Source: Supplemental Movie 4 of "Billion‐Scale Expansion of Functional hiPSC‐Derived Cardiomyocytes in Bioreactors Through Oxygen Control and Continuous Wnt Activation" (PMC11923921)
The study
The authors differentiate human induced pluripotent stem cells into cardiomyocytes (hiPSC-CM), then culture them with the Wnt pathway activator CHIR99021 (2 µM), comparing flat static flasks with stirred-tank bioreactors, different ways of inoculating the cells, and different oxygen levels.

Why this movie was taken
It documents live cells at the end of one condition, STB_Agg, in which aggregates were first formed in microwell plates for two days and then moved to the stirred bioreactor, without oxygen control. The supplement says day 11; the main text gives 10 days of culture. The match to STB_Agg rests on the caption number; similar movies exist for other conditions. Single panel, greyscale transmitted light, no fluorescent marker; the dark rounded bodies are cell aggregates. Scale bar 200 µm. No clock is printed, and frame interval and playback speed are not stated; many frames are repeats.

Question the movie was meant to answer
What, if anything, do the aggregates do over the recording, and is it the same in all of them?

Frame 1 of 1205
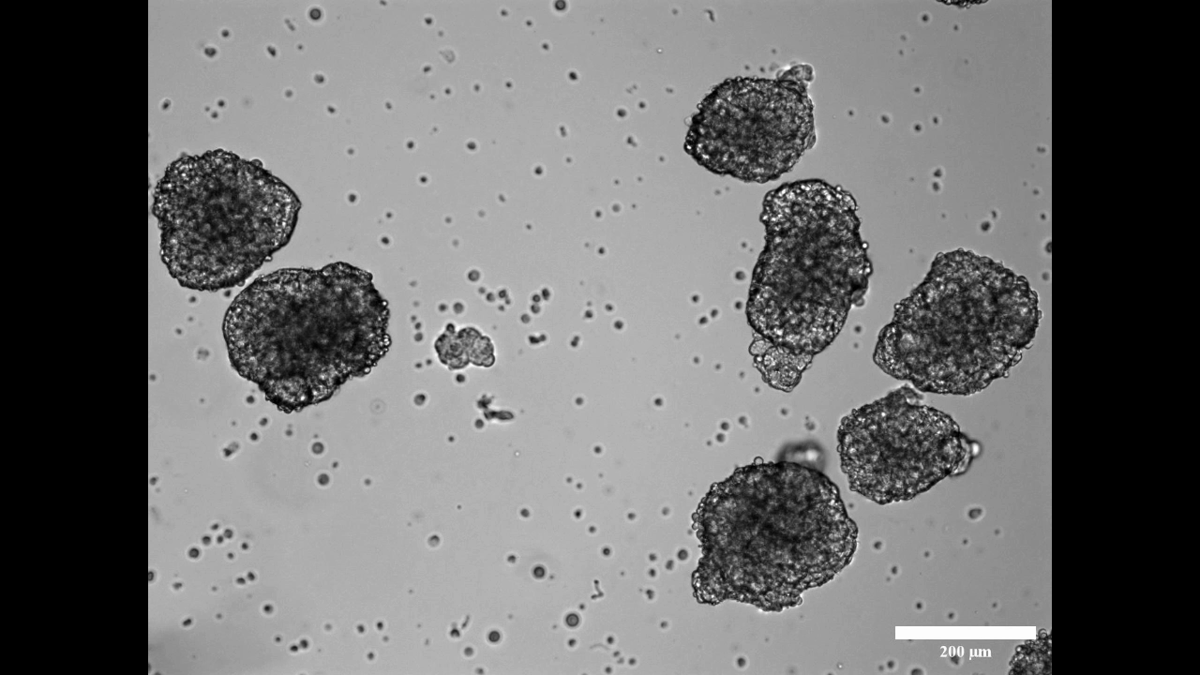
The bodies are aggregates of human stem cell-derived cardiomyocytes, each a small free-floating piece of heart-like tissue held together by cell-cell adhesion. In such cells generally, spontaneous depolarisation opens calcium channels, calcium released from internal stores activates the sarcomeres, and gap junctions spread the excitation so that an aggregate can contract as a unit. Aggregates that do not touch have no such electrical link, so each should keep its own rhythm. CHIR99021 inhibits GSK3 and stabilises β-catenin; in other work this pushes immature cardiomyocytes to divide while holding back maturation, so whether these cells still contract after the expansion culture is a real question.

Here the cells have stayed in compact aggregates roughly 150 to 250 µm across, with rounded cells bulging at their surfaces. Their dark centres mostly reflect thickness and do not by themselves show necrosis. Several aggregates carry paler, looser lobes, and one is elongated, probably through fusion or incomplete compaction. A small pale clump and many scattered round bodies, probably shed or dead cells and debris, suggest some loss from the aggregates or incomplete incorporation. A single frame cannot show beating; the test is whether each outline shortens and relaxes repeatedly, rather than drifting as a whole.

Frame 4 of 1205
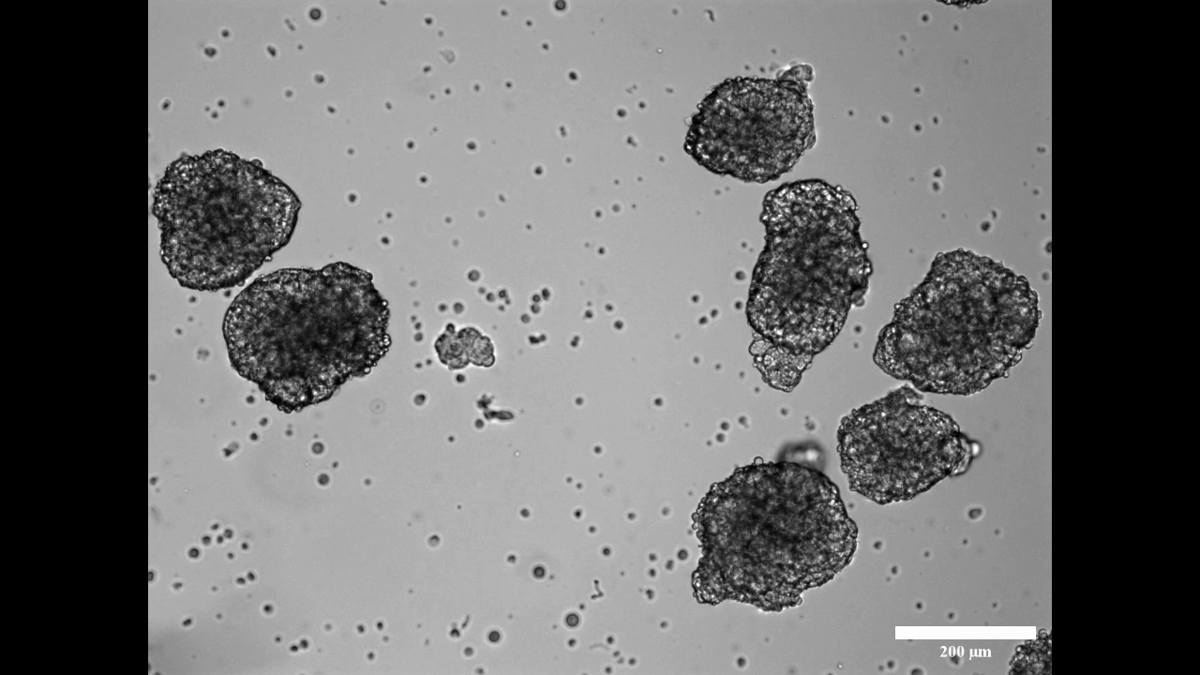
The aggregates show no contraction over this interval. The two neighbouring aggregates near the small pale clump keep the same outlines, surface cells and internal texture, and the other aggregates and loose cells also hold their positions, with any differences no larger than frame-to-frame flicker.

This stillness does not yet mean the cardiomyocytes are quiescent. Beating aggregates spend much of each cycle relaxed, while calcium is pumped back into stores or out of the cells and the membrane drifts toward the next threshold, so a few frames could fall entirely within that pause. The frames may also be repeats covering almost no real time. Whether these cells lost spontaneous activity during the CHIR99021 culture therefore remains open, and nothing here separates one aggregate's behaviour from another's.

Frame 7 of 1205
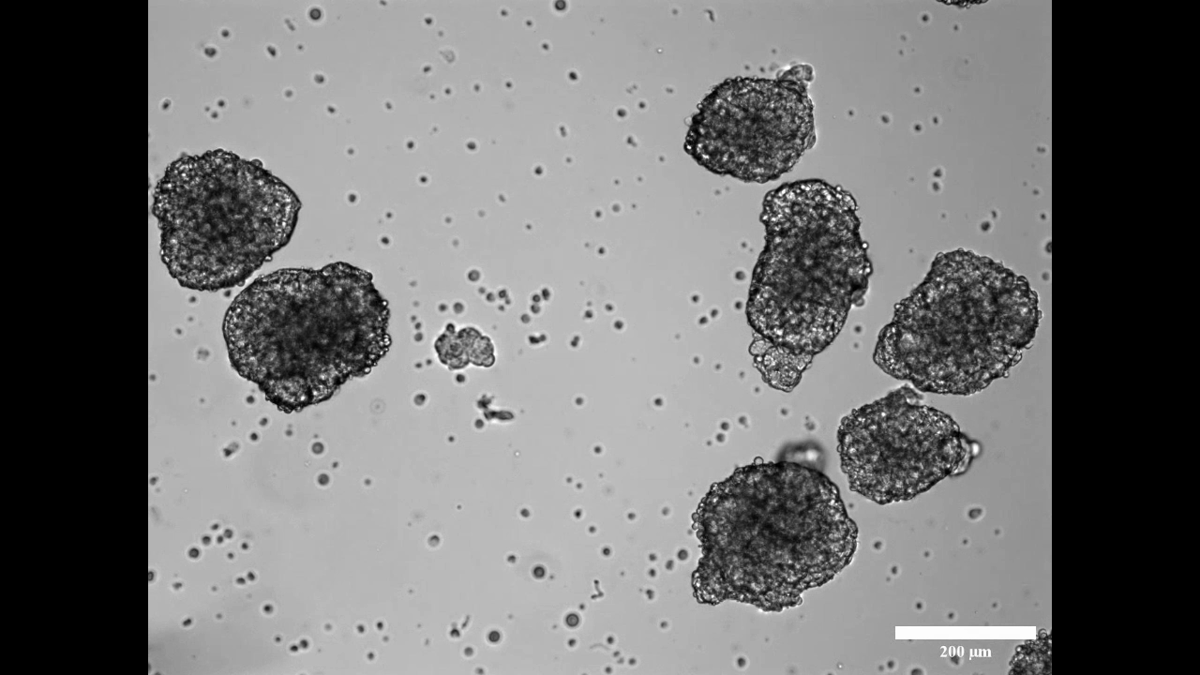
Two aggregates have begun to move within themselves, so the cardiomyocytes are not uniformly at rest. The broad aggregate and the one facing the small pale clump shift their surface cells and internal texture by about 0.1 to 0.2 µm. The loose cells around them stay put, and so does the elongated aggregate with its pale lobe. Flow, stage movement or image flicker should have touched all of these alike.

Movement this small inside a cohesive tissue fits a change in sarcomere tension, either the start of a pull or the release of one that began before the recording. The direction is not yet clear from so short a step. An aggregate cut off by the edge of the field may be moving slightly too. The aggregates already differ: some are changing tension while their neighbours are not, as expected if separate aggregates pace themselves.

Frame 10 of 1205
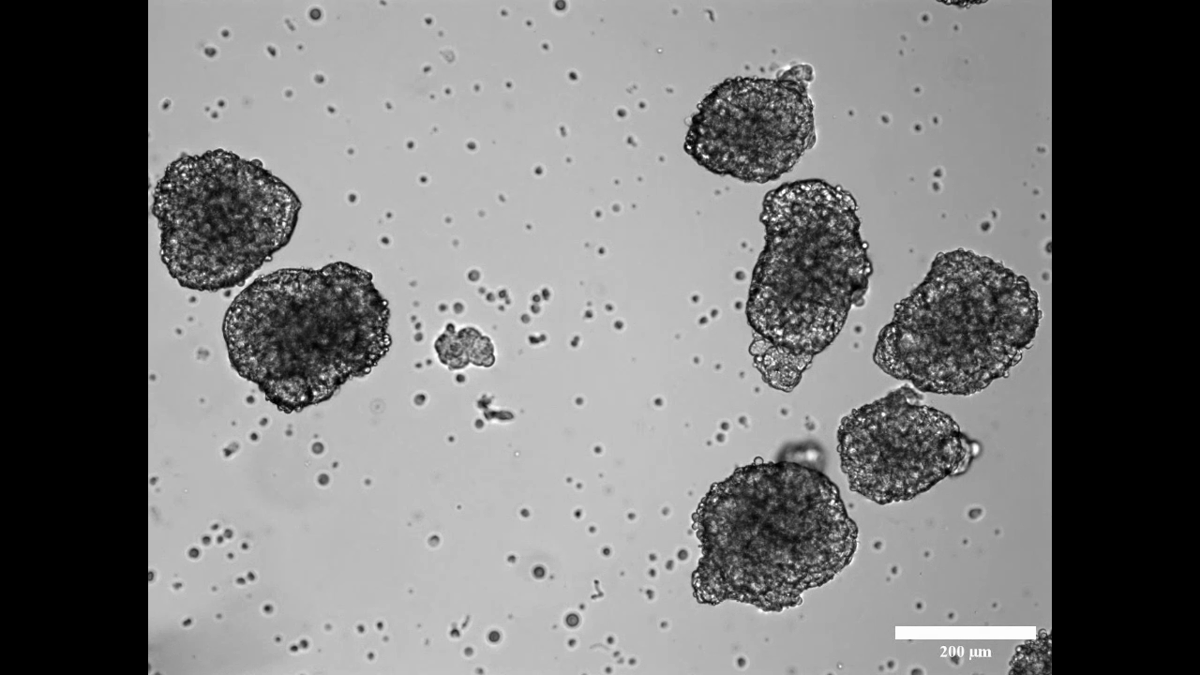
The aggregate facing the small pale clump and the broad aggregate keep moving the same way, and the movement now looks like relaxation. The broad aggregate's outer margin creeps outward and the clump-side aggregate widens. Tissue should lengthen like this as calcium is pumped back into stores or out of the cells and the sarcomeres release. Both were therefore probably caught already contracted when the recording began, so the first image was not a resting state.

The elongated aggregate, the large one and the smaller one nearly touching the broad one do not move. The loose cells are also still, so the medium is calm and cannot account for two separate aggregates re-extending. Some of these cardiomyocytes thus still generate force after the CHIR99021 culture. Whether the quiet aggregates are between beats or silent remains open.

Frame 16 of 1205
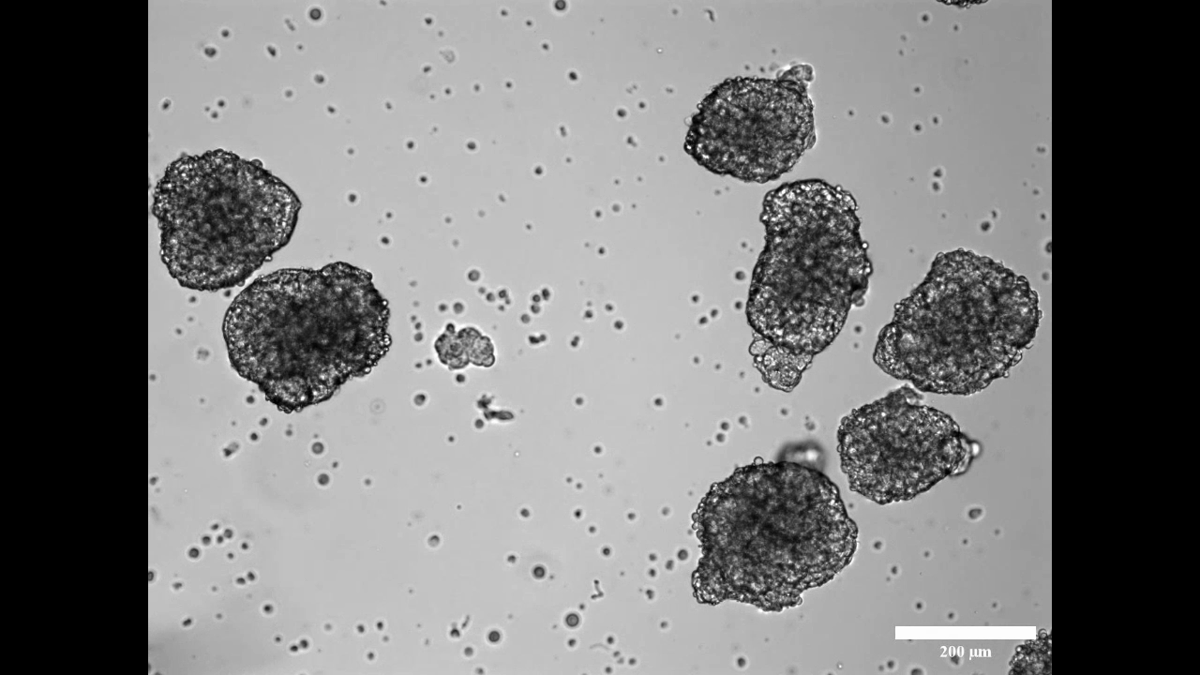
The broad aggregate and the one facing the small pale clump continue to relax, and the clump-side one is well ahead. Its remaining shortening has fallen to less than half of what it was at the start, whereas the broad aggregate still holds most of its contraction. The partial aggregate at the edge of the field has nearly finished a relaxation of its own. Three aggregates are therefore at three different points of a beat, which is hard to reconcile with a shared disturbance and fits separate pacemakers.

The smaller aggregate does not follow its broad neighbour across the narrow gap, and the elongated and large aggregates with their lobes also hold still. These quiet tissues and the still loose cells make a useful baseline. The cardiomyocytes in them may be between beats or not firing, and too little has been seen to tell.

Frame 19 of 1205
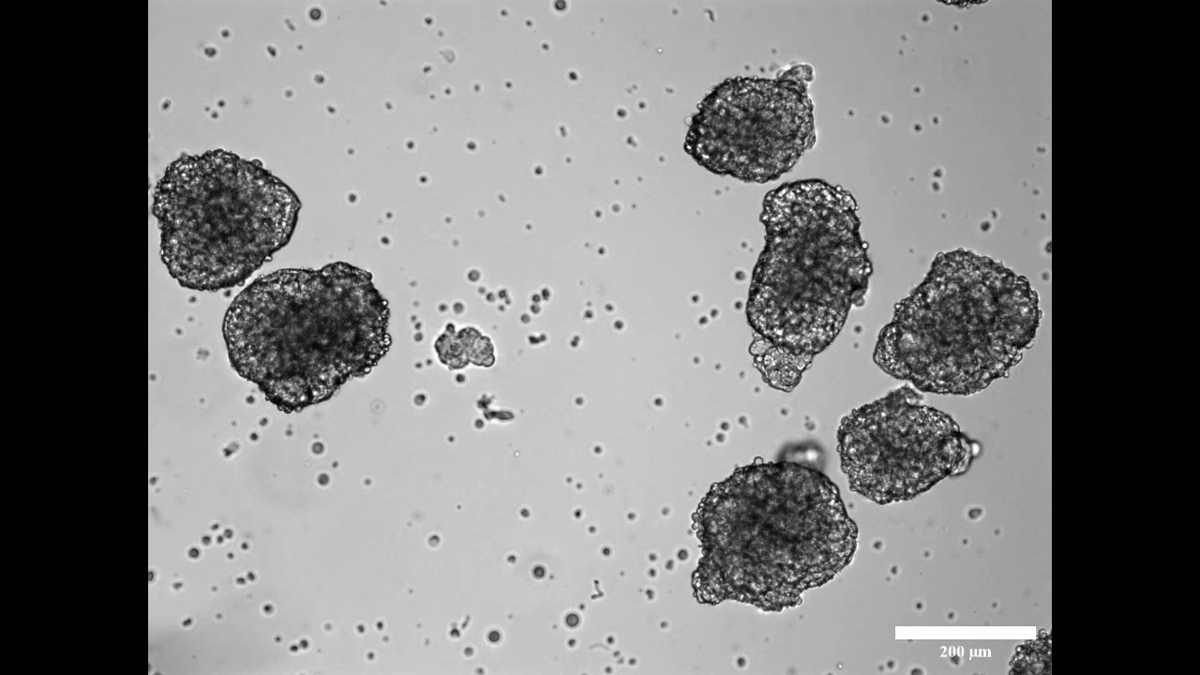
The two relaxing aggregates go on lengthening slowly. The broad one and the one facing the small pale clump each shift by about 0.1 µm, while the clump-side partner and the large and elongated aggregates stay fixed. The edge aggregate has come to rest. In cardiac muscle generally, relaxation lasts longer than the pull, because calcium removal and cross-bridge detachment set its speed, and a decline spread over many frames fits that.

The smaller aggregate's cap and margin may be starting to shift, but the change is barely above that in the quiet aggregates, so it is only a candidate. If it grows while the broad neighbour is still relaxing, the two are not contracting as one tissue despite nearly touching.

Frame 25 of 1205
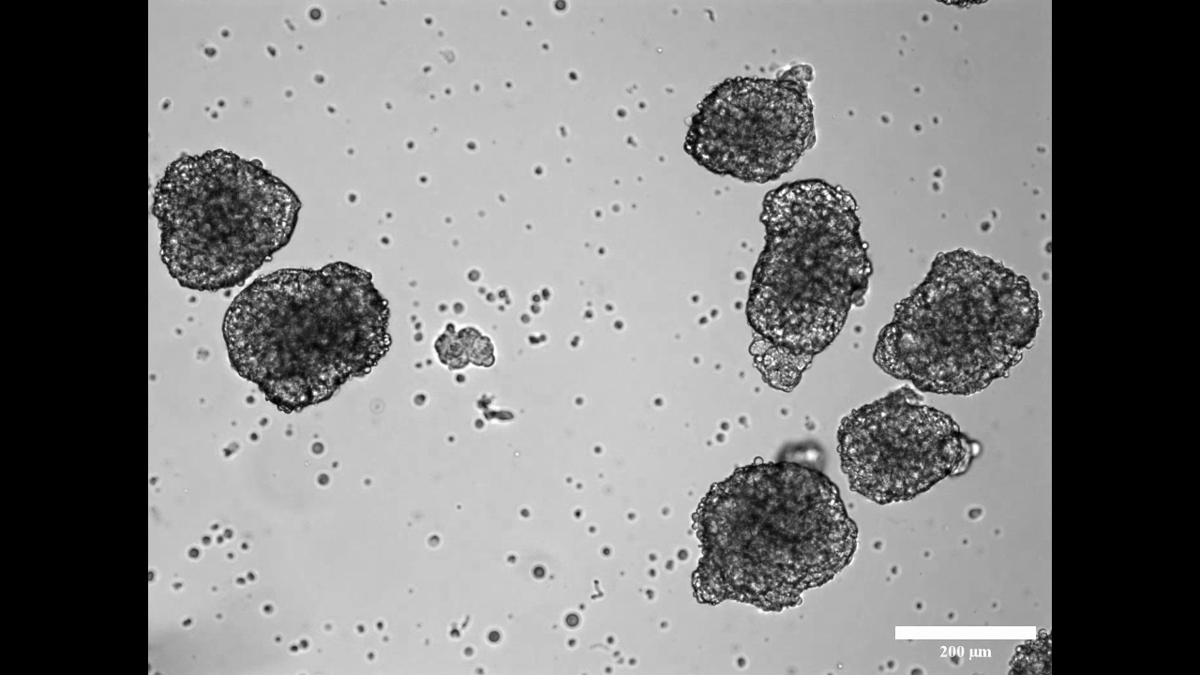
The smaller aggregate now starts a movement of its own while its broad neighbour is still relaxing. Its cap, its margins and its interior texture begin to shift together, so the cells in it are moving as one coupled tissue. Because the broad aggregate is moving outward in the release phase at the same time, the two are out of phase. Excitation therefore does not appear to be shared across the narrow gap between them in this beat.

The aggregate facing the small pale clump is in the last part of its relaxation. The faint change in its interior belongs to that movement, since its surface cells are drifting back outward with it. The elongated and large aggregates and the clump-side partner remain still, along with the loose cells, so at least two aggregates are active and others are waiting or silent.

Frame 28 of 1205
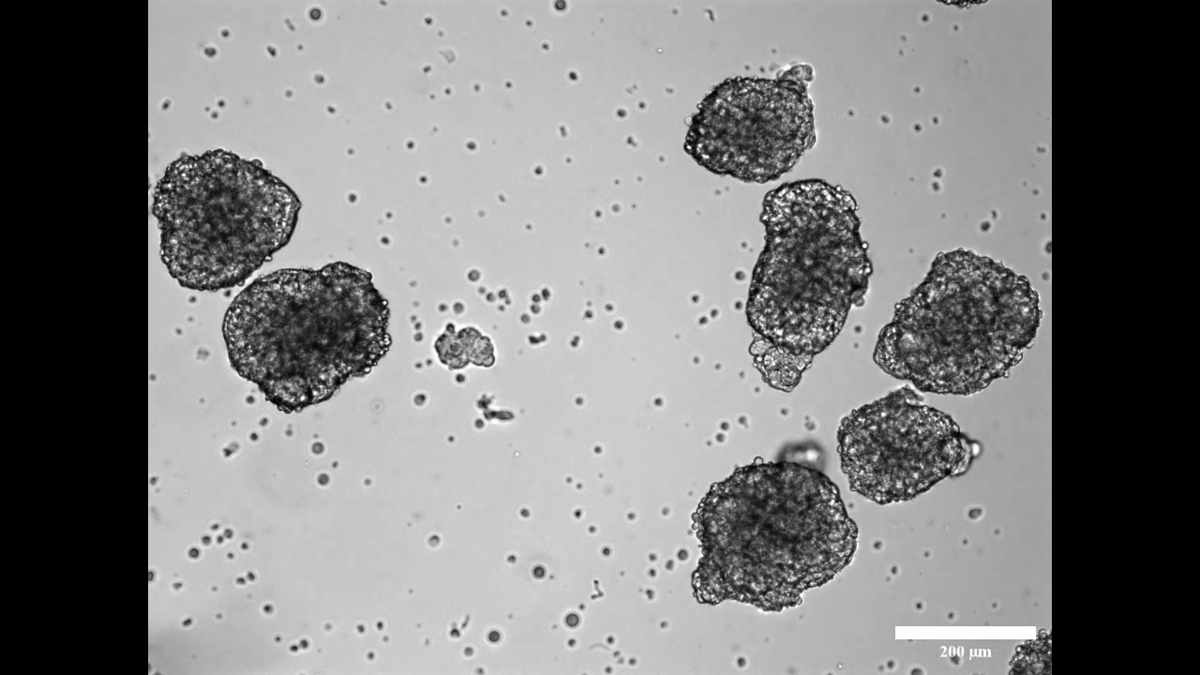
The broad and smaller aggregates both move clearly now, in opposite phases. The broad one relaxes at close to its fastest pace, its surface cells moving outward. The smaller one is building its contraction, and its cap and margin advance together. Each shifts by about 0.2 µm in this short step, while the elongated and large aggregates show only background jitter.

The smaller aggregate is displaced as a whole as well as deformed, so it probably rocks on its support as its cells pull. Passive pushing by the broad aggregate is a possible contributor, but the push would have to come during that neighbour's release. Its own firing cells are the simpler explanation. The aggregate facing the small pale clump has almost returned to rest.

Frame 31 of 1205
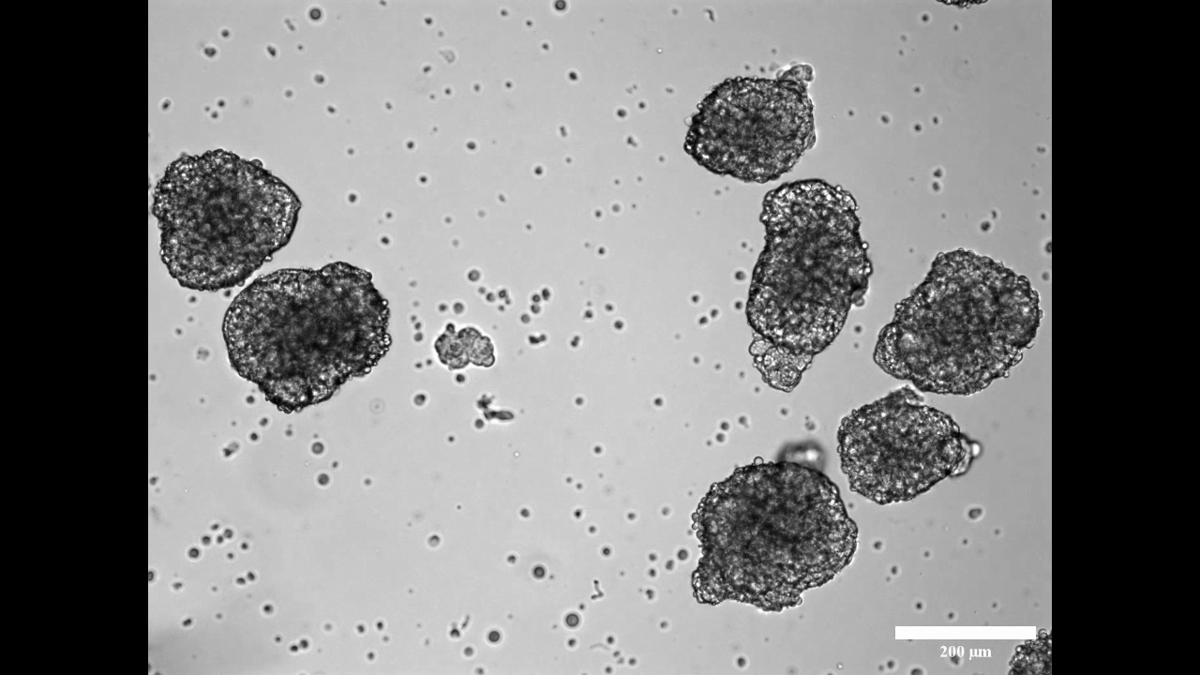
The broad aggregate continues its release and the smaller one continues to contract, while the aggregate facing the small pale clump settles into rest. The clump-side aggregate's width has come back and only a slow creep of its surface remains, which completes the one relaxation seen in it so far.

The smaller aggregate pulls more slowly than might be expected of tissue in which gap junctions excite every cell almost at once. A gradual rise could mean that excitation reaches its parts one after another, that its cells release calcium slowly, or that much of the movement is the whole body tilting. The elongated aggregate, the clump-side partner and the large one stay still, so the beats seen so far belong to individual aggregates.

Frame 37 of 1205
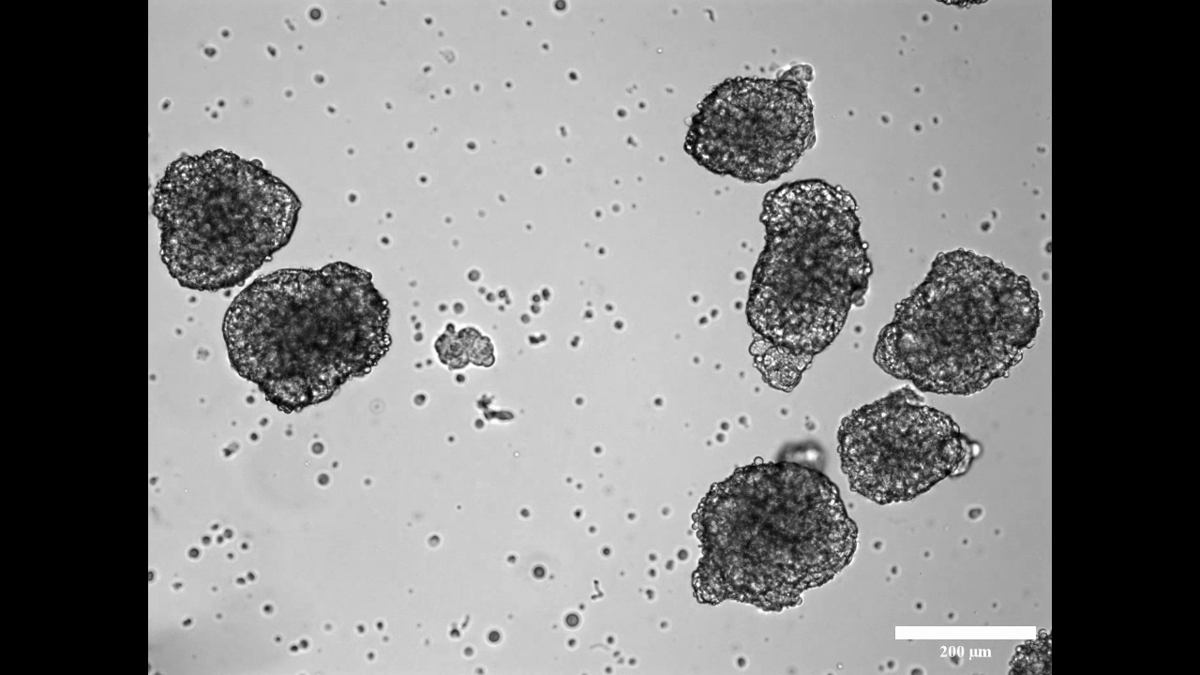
The smaller aggregate keeps building its contraction while the broad one nears the end of its relaxation. The smaller aggregate's cap and margin travel farther in the same direction, and the broad aggregate's outer margin has almost returned outward. A movement that keeps its direction over so many frames, in one tissue and not in the loose cells beside it, is not flicker.

The elongated aggregate holds its length, its slight waist and its pale lobe, and the gap to the aggregate beyond its lobe-free end is unchanged, so neither of these contracts here. The pair beside the small pale clump is at rest. Aggregates under the same medium and stage thus differ at the same moment, which points to rhythm set inside each one.

